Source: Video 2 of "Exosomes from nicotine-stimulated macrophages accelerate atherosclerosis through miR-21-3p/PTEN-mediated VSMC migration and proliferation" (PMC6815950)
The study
The authors collect exosomes (nanosized vesicles) released by mouse RAW264.7 macrophages grown with or without nicotine, and test how they act on cultured mouse vascular smooth muscle cells (VSMCs) and in a mouse model of atherosclerosis.

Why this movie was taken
It is one of two recordings accompanying the tests of how VSMCs and added exosomes interact. Exosomes were labelled with the green membrane dye PKH67 and added to VSMCs in culture. A label in the movie reads M-Exos, meaning exosomes from control macrophages not given nicotine. Single panel: green is PKH67; the grey image is probably transmitted light, though the paper does not say so for the movie. The red circle was added by the authors; its meaning is not explained. Scale bar 25 µm. Frame interval and total time are not given, and no clock is visible in the frames supplied. The caption gives no details, so the link to this experiment rests on the text and label.

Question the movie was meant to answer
Where are the labelled exosomes relative to the VSMC, and does their position or amount change over time?

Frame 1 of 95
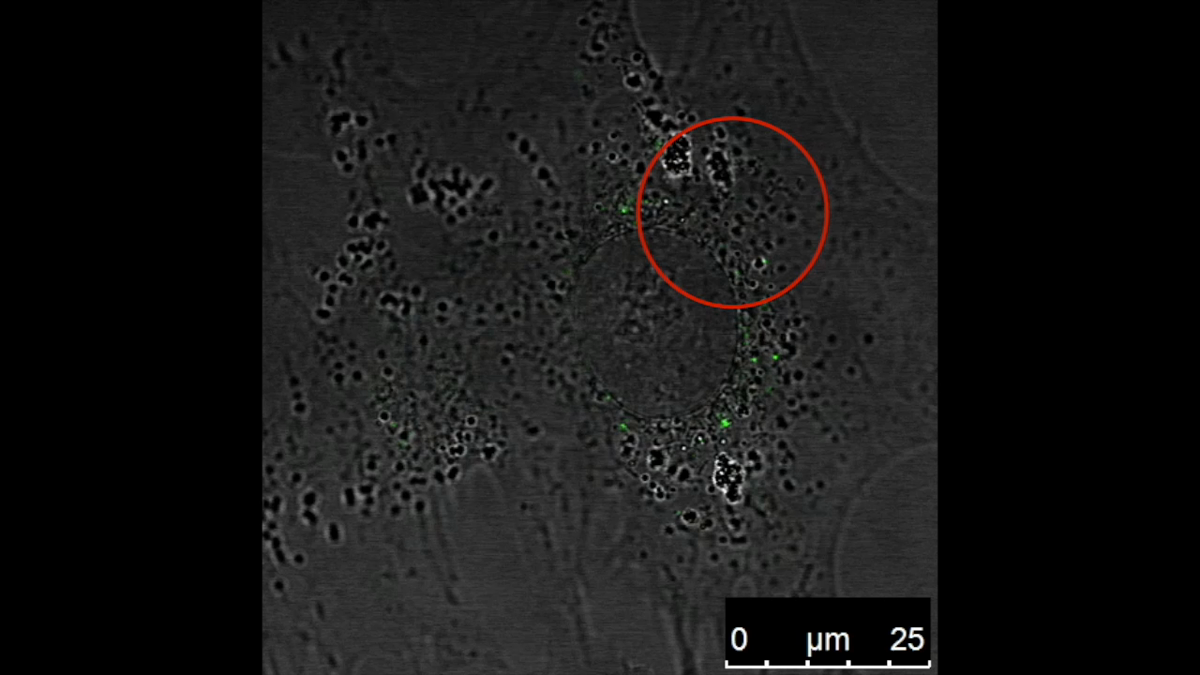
A vascular smooth muscle cell is being tested as a recipient of macrophage exosomes, membrane vesicles roughly 30 to 150 nm across that carry proteins and RNAs between cells. In other cells, exosomes bind the surface and mostly enter by endocytosis; motors then carry the endosomes along microtubules toward the nucleus, where late endosomes and lysosomes gather. The movie asks whether PKH67-labelled vesicles from control macrophages follow such a path.

The cell already has about 20 PKH67 puncta within a few micrometres of its large, oval nucleus, about 20 by 23 µm. They sit in granule-rich cytoplasm and are absent from the nuclear area, so exosome material had probably been taken up before filming began. One image plane cannot exclude vesicles lying on the cell surface. A second granule-rich patch, about 20 µm from the nuclear edge, has a few weaker puncta and faint diffuse label; it may belong to this cell or a neighbour. The brighter spots, roughly 0.6 to 0.9 µm, are too large to size single exosomes and may be loaded endosomes, exosome clusters or dye aggregates.

The cytoplasm is crowded with round, refractile bodies, perhaps lipid droplets or vacuoles, and a few compact granular bodies that could be lysosomal. Most carry no detectable PKH67. In the circled cytoplasm label is weak, but one punctum touches the rim of a refractile body, and another lies near the outer edge of the larger granular body, so some contacts already exist.

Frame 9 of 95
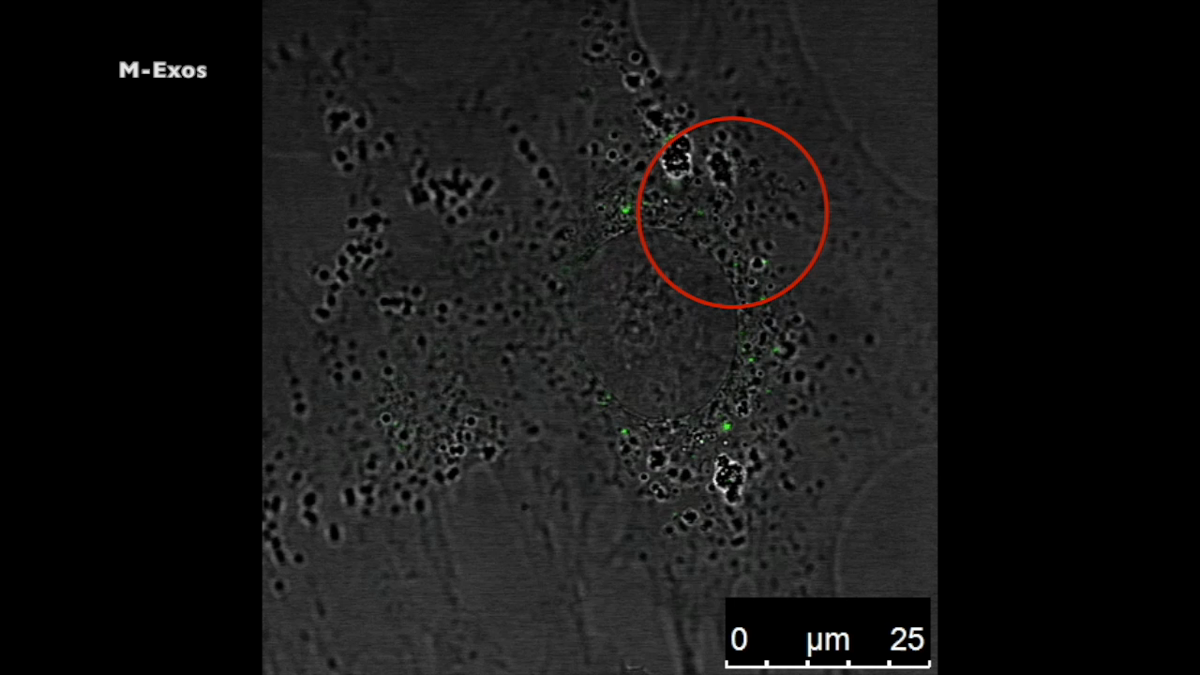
The vascular smooth muscle cell keeps its PKH67-labelled material beside the nucleus, while individual carriers make only short moves. The opening image is held until just before this frame, so the apparent pause says nothing about transport and the changes amount to one recorded step.

Across that step, the brightest puncta above and below the nucleus stay within about 0.5 µm of their places, and the weaker ones along its side shift by up to about 1 µm. The largest shift, nearly 2 µm, brings label along the outer edge of the larger granular body, away from the nucleus. The punctum on the refractile body's rim does not leave it. Unlabelled refractile bodies are also rearranged slightly, so general cytoplasmic jostling, or a small focus change, could explain much of this. Tethered endosomes making brief motor-driven steps would look similar.

A faint punctum has appeared in the circled cytoplasm near the nucleus. It may have moved into the focal plane, so it is not yet evidence of new uptake or directed transport.

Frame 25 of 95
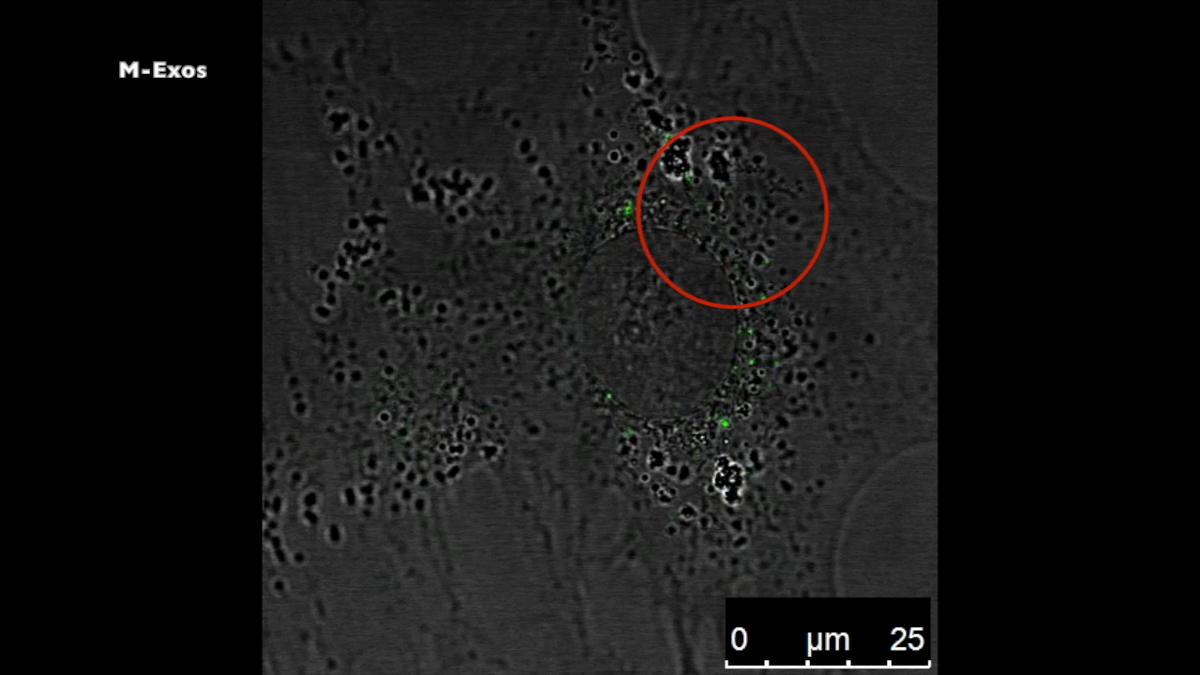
The smooth muscle cell holds most of its PKH67-labelled cargo around the nucleus, while the clearest change is in the circled cytoplasm. Over only two recorded steps, a punctum shows up against the nuclear-side edge of the larger granular body and remains there at the second. Label also stays at this body's opposite, outer edge at both steps, shifting by less than 1 µm, so two separate spots now border it. The faint punctum noted earlier, nearer the nucleus, brightens at the first step and then nearly fades, which fits a carrier crossing the focal plane better than gain and loss of exosomes.

Labelled endosomes may be docking on a lysosome-like compartment, but contact in one plane does not show fusion, and the body's identity is unknown. The punctum on the refractile body's rim also keeps its contact. The bright puncta above and below the nucleus stay within about 0.6 µm, and the upper one looks more spread out, perhaps a cluster loosening. Unlabelled bodies, including a row away from the nucleus, also rearrange while the granular bodies hold position. The cytoplasm is therefore generally mobile, with no clear net inward transport or sustained rise in label.

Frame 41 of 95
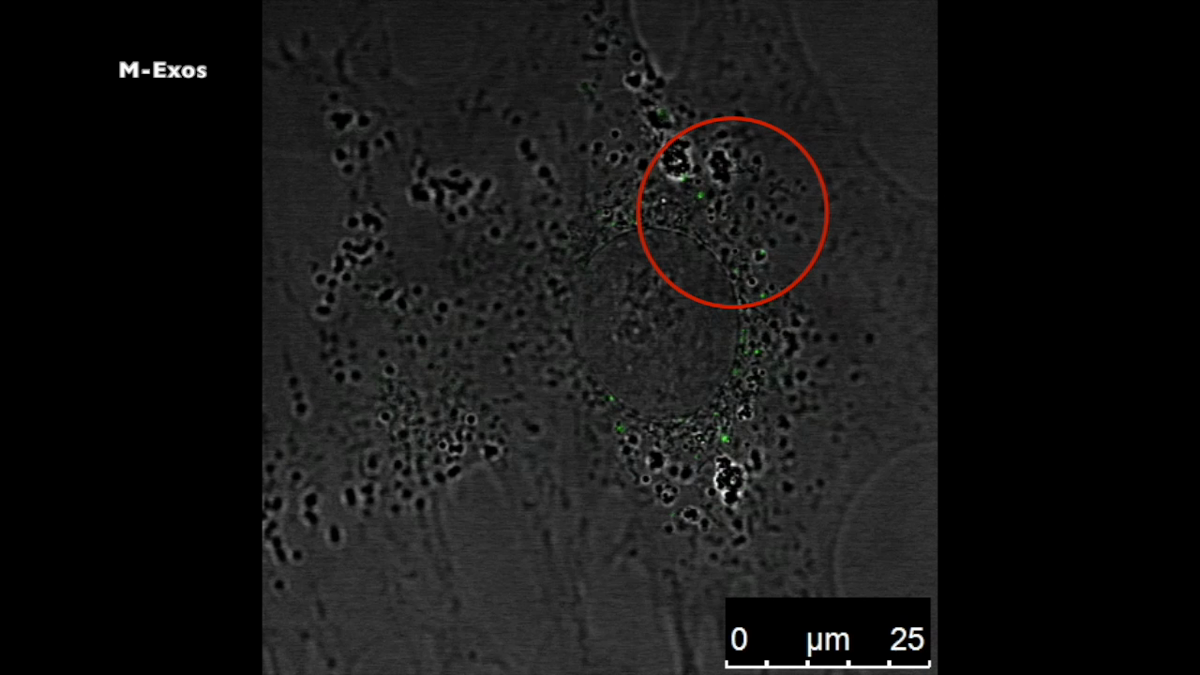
The smooth muscle cell is redistributing its PKH67-labelled carriers around the nucleus, with no single inward stream. Over two recorded steps, the bright punctum below the nucleus moves nearly 2 µm away from it, mostly at the second step, toward the granular body there. The upper cluster shrinks and shifts, then breaks into faint spots, so it may have dispersed or left the focal plane.

In the circled cytoplasm, a distinct punctum appears 2 to 3 µm from the larger granular body and then stays put. The spot at that body's nuclear-side edge remains, so the new punctum need not have come from it; it lies near where a faint one was fading and may be the same carrier back in focus. Label is lost from the body's outer edge, and weak label appears farther from the nucleus beyond it, perhaps the same material moving outward. The punctum that has bordered a refractile body since the opening image slides from its side to lie over its edge, which suggests a lasting attachment, although fusion is unproven.

Such mixed directions fit endosomes pausing and moving both ways along microtubules, though focus could contribute. The puncta lose roughly 10 to 25% of their label while their number hardly changes.

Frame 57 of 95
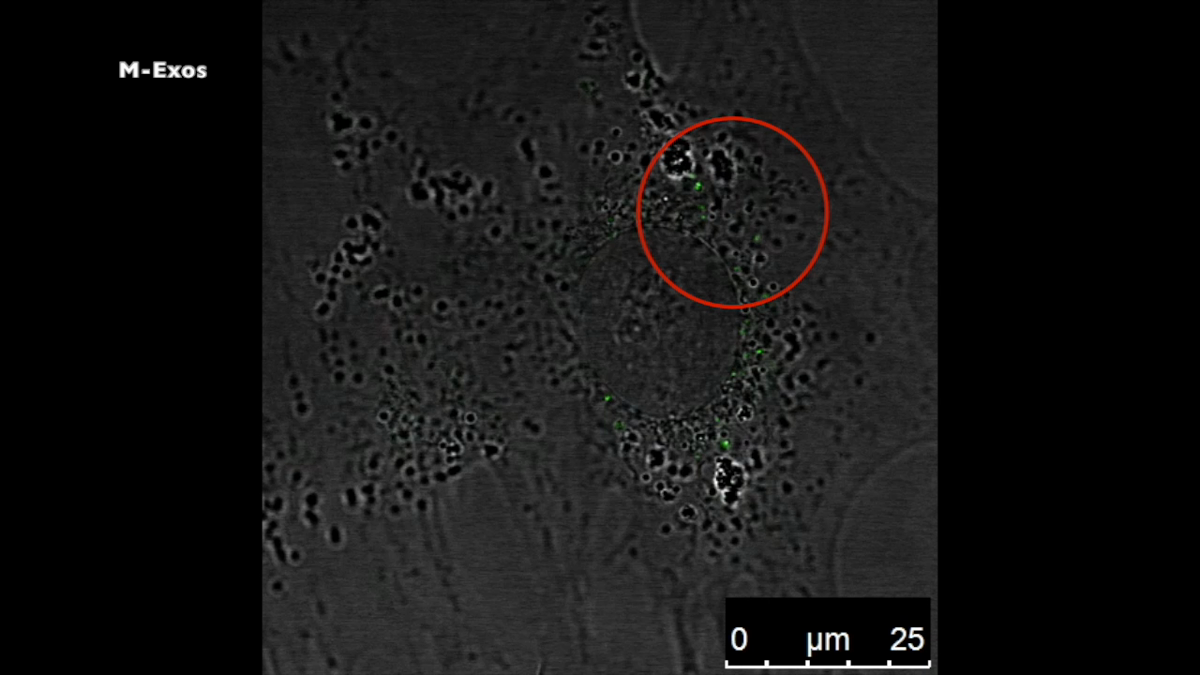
The smooth muscle cell keeps shuffling its PKH67-labelled carriers within the cytoplasm around the nucleus, and one long-held contact ends. The punctum that had bordered a refractile body in every recorded image until now jumps about 2 µm off it at the first of two recorded steps, then stays put. If it is the same carrier, persistent attachment followed by release suits a tethered endosome better than a passing encounter, and the punctum's survival argues against its having merged with the body.

Near the larger granular body, the distinct punctum is lost from its place at the first step while label lies at the body's edge; at the second, a bright punctum sits about 1 µm from the original position, with weak label still at the edge. A carrier may have moved toward the body and back, but different carriers crossing the focal plane would look alike. Weak puncta also return nearer the nucleus.

Below the nucleus, the bright punctum dims and shifts less than 1 µm, so its earlier outward run has not clearly continued. Probably many endosomes are tethered or paused between short moves. PKH67 stays out of the nuclear area, and the label in the puncta falls by roughly another 10 to 15%.

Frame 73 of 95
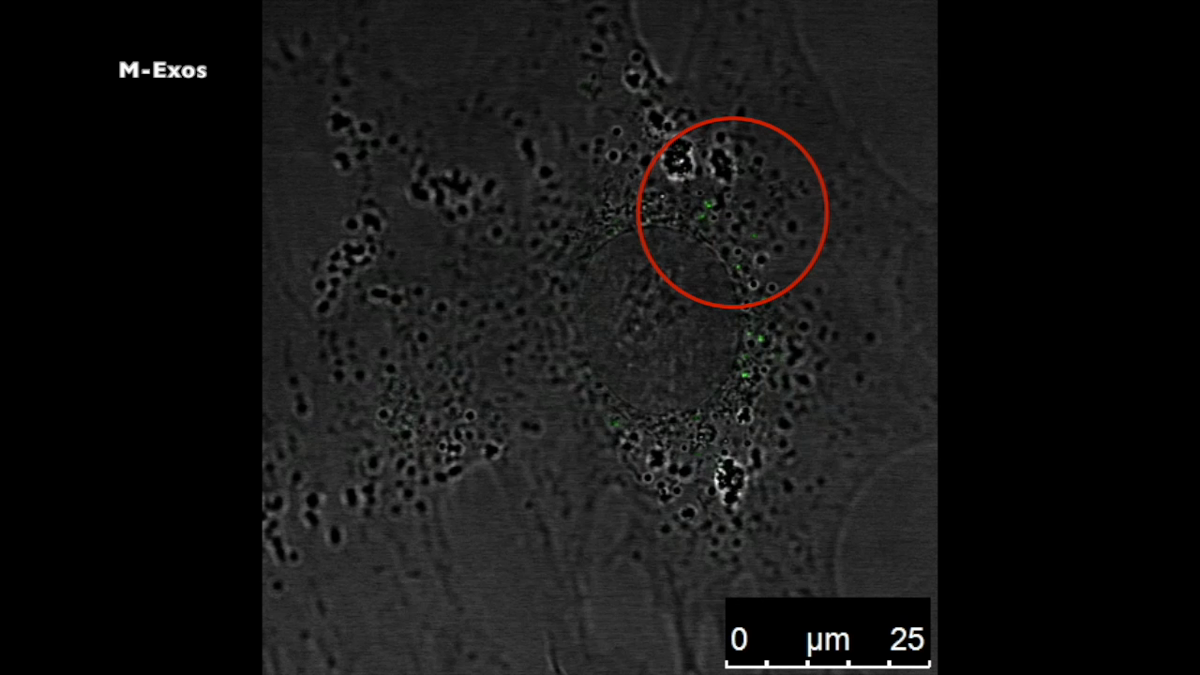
The smooth muscle cell brings two groups of PKH67-labelled carriers close together in the circled cytoplasm, away from the larger granular body. At the first of two recorded steps, the bright punctum beside that body is replaced by a dimmer one about 1.7 µm farther off, near the weaker spot on its nuclear side. At the second, the pair lies about 1 µm farther from the body, still partly separate. If these are the same carriers, they left the body's vicinity together, perhaps as endosomes meeting along a shared microtubule, but fusion is not shown. The label that had bordered the granular body fades at the first step and is gone at the second, so that contact also ends.

Below the nucleus, the bright punctum shifts about 1 µm toward the other granular body and dims, then is nearly lost, while label along the nucleus's side brightens. The lost punctum may have left focus. Brightening and fading together suggest redistribution, but the balance is now toward loss: the puncta drop from about 20 to 14 and their summed label by about 30%. Bleaching or a slow focus change could do this as well as degradation, and the label does not say which.

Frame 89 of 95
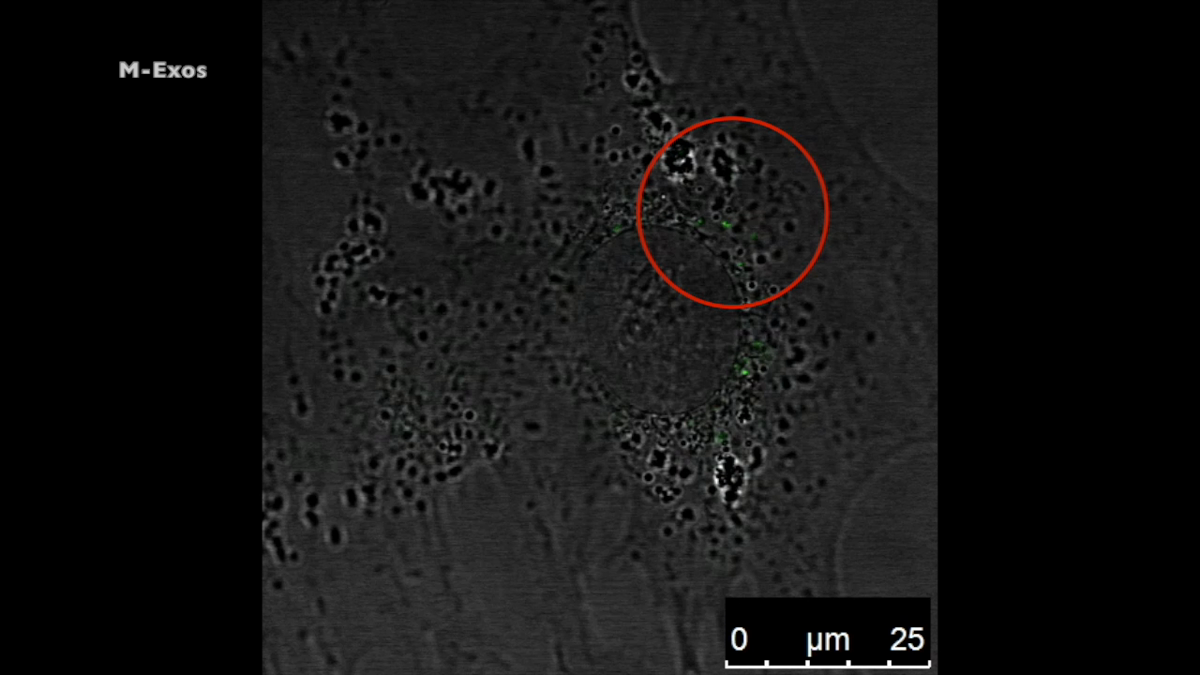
The smooth muscle cell appears to move a PKH67-labelled carrier through the circled cytoplasm, and the close pairing seen earlier does not last. Over two recorded steps, the pair gives way to one compact bright punctum, which then lies about 2 µm farther on, roughly 3 µm farther from the larger granular body overall and slightly nearer the nucleus. Counted from its place beside that body four recorded steps earlier, the path covers nearly 6 µm in almost a straight line. A weak spot remains near the former nuclear-side partner, so one carrier may have left while the other stayed. That argues against stable fusion. Repeated displacements the same way suit a motor-driven run, although substitution by another carrier cannot be excluded.

Along the nucleus's side, one bright punctum stays within about 0.5 µm, probably tethered or paused, while its neighbour becomes more diffuse. A blurred spot returns below the nucleus near where the bright punctum had vanished, which favours a carrier leaving and re-entering focus. Distant unlabelled bodies also shift, so general cytoplasmic motion continues. PKH67 remains perinuclear without accumulation or nuclear entry; the puncta fall further, from about 14 to 10, and the cell's transmitted-light image dims far less, so a label-specific loss such as bleaching is likely.

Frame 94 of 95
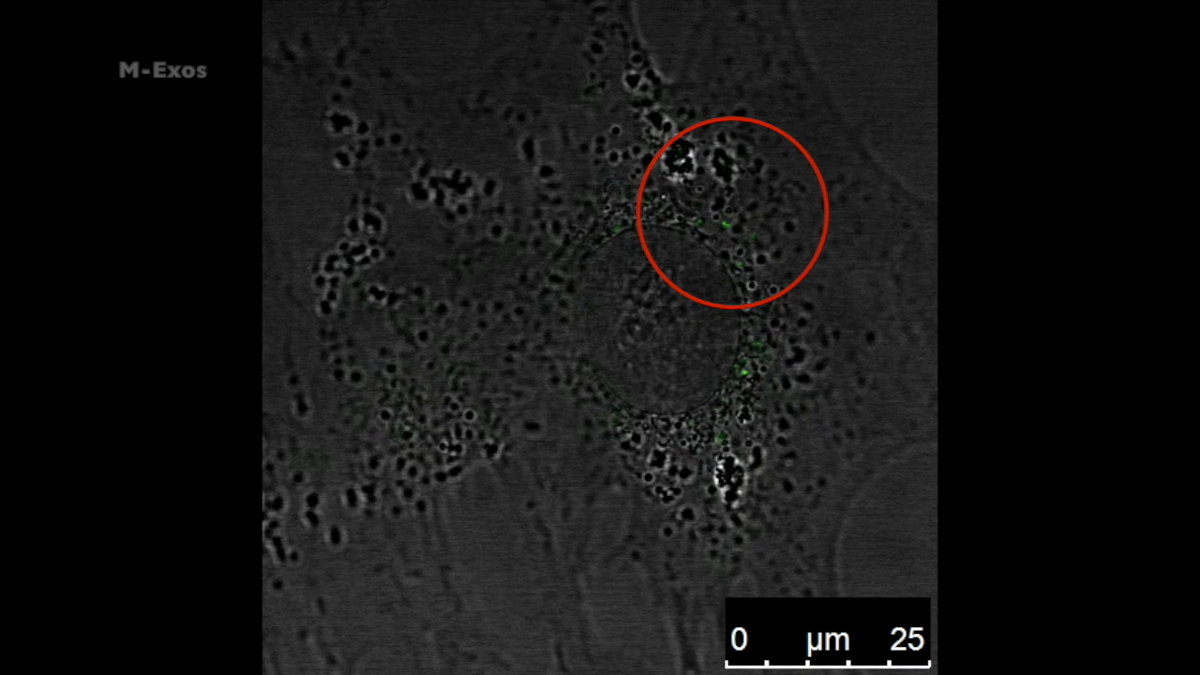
The smooth muscle cell shows no new behaviour here: its PKH67-labelled carriers and unlabelled bodies all keep their positions, even those that were jostling at every earlier step. The last recorded image is being held while the title fades. This stillness is not evidence of tethering, and whether the carrier in the circled cytoplasm would have continued its run remains unknown.

Over the whole movie, macrophage exosome label stays as sparse puncta mainly around the nucleus, outside the nuclear area. Individual puncta shift by up to a few micrometres per step in mixed directions, with no clear net inward movement. Their amount falls: about 24 detectable puncta become 10 and their summed label drops by roughly half, mostly in the second half of the clip. The faint diffuse label away from the nucleus fades by a similar fraction, so a cell-wide cause such as photobleaching, perhaps with a slow focus change, is more likely than export or degradation of particular carriers.

The pattern fits material taken up before filming and now shuffled among endosomes, but one focal plane without a membrane or lysosome marker cannot prove internalisation, fusion or cargo delivery, and PKH67 reports the dye rather than intact exosomes.

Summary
Cells generally take up exosomes by endocytosis, then motors carry the endosomes along microtubules and sort them toward recycling or lysosomes; late endosomes use dynein to reach the perinuclear area (PMC7737607). This vascular smooth muscle cell probably took up macrophage exosome material before filming: sparse PKH67 puncta already surround its nucleus at frame 1. With no clock, timing is by frame only; the clip holds just 12 recorded images, each shown for about eight frames.

The cell then shuffles these carriers locally while their label fades. Label lies near or against the outer edge of a large granular body at frames 1–25, and from frame 17 another spot borders its nuclear side. A punctum touches the rim of a refractile body from frame 1 to 41, then leaves it by frame 49. By frame 41 the upper perinuclear cluster has broken up and the punctum below the nucleus has moved nearly 2 µm outward. In the circled cytoplasm a bright punctum beside the granular body at frame 57 seems to move nearly 6 µm away by frame 89. Unlabelled bodies also shift, so motors, general cytoplasmic motion and focus changes may all contribute. Frame 94 is the frame 89 image held.

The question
The movie answers this partly. PKH67 puncta lie mainly within a few micrometres of the nucleus, in granule-rich cytoplasm, and are absent from the nuclear area throughout; a second granule-rich patch about 20 µm away carries weaker label. Positions do change, by up to a few micrometres per step in mixed directions, most clearly in the circled cytoplasm (frames 57–89), while the population stays perinuclear. The detectable amount in this plane falls: about 24 puncta at frame 1 become 10 at frame 89 and their summed label drops by roughly half, mainly after frame 41, while the transmitted-light image dims by only about a tenth. Diffuse label fades in parallel, and the companion recording of exosomes from nicotine-treated macrophages also loses over 40% of its bright label during its 29 images. Photobleaching, perhaps with slow defocus, is therefore more likely than clearance, but this is not proven. Surface binding, uptake and intact cargo are not resolved, because there is no membrane marker and PKH67 reports only dye. One control-exosome cell says nothing about nicotine's effect.

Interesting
First, contacts with other bodies last and then end. Label borders the large granular body's nuclear side from frame 17 to 65 and is gone by 73, and the refractile-body contact spans six recorded images. These carriers may dock without delivering, or simply be held nearby. Confidence is low; LysoTracker or LAMP1 with rapid three-dimensional imaging would test this.

Second, one carrier apparently takes four successive steps away from the granular body in nearly a straight line (frames 57–89), while other puncta stay near their places. Carriers may differ in motor engagement or tethering. Confidence is moderate because identities could switch; faster tracking with labelled microtubules, with and without nocodazole, would help.

Third, abundant refractile bodies mostly lack PKH67 throughout. They could be lipid droplets, meaning a lipid-loaded smooth muscle cell, or vacuoles from culture stress. Their lack of label is fairly clear, their identity is not. A neutral-lipid stain and cells without exosomes would distinguish these. Whether the puncta themselves require exosomes needs more than a dye-only control: in other cells, proteins and lipoproteins in vesicle-poor fractions transferred lipophilic dye even when dye alone did not (PMC5699187), so a vesicle-depleted preparation labelled the same way is needed.

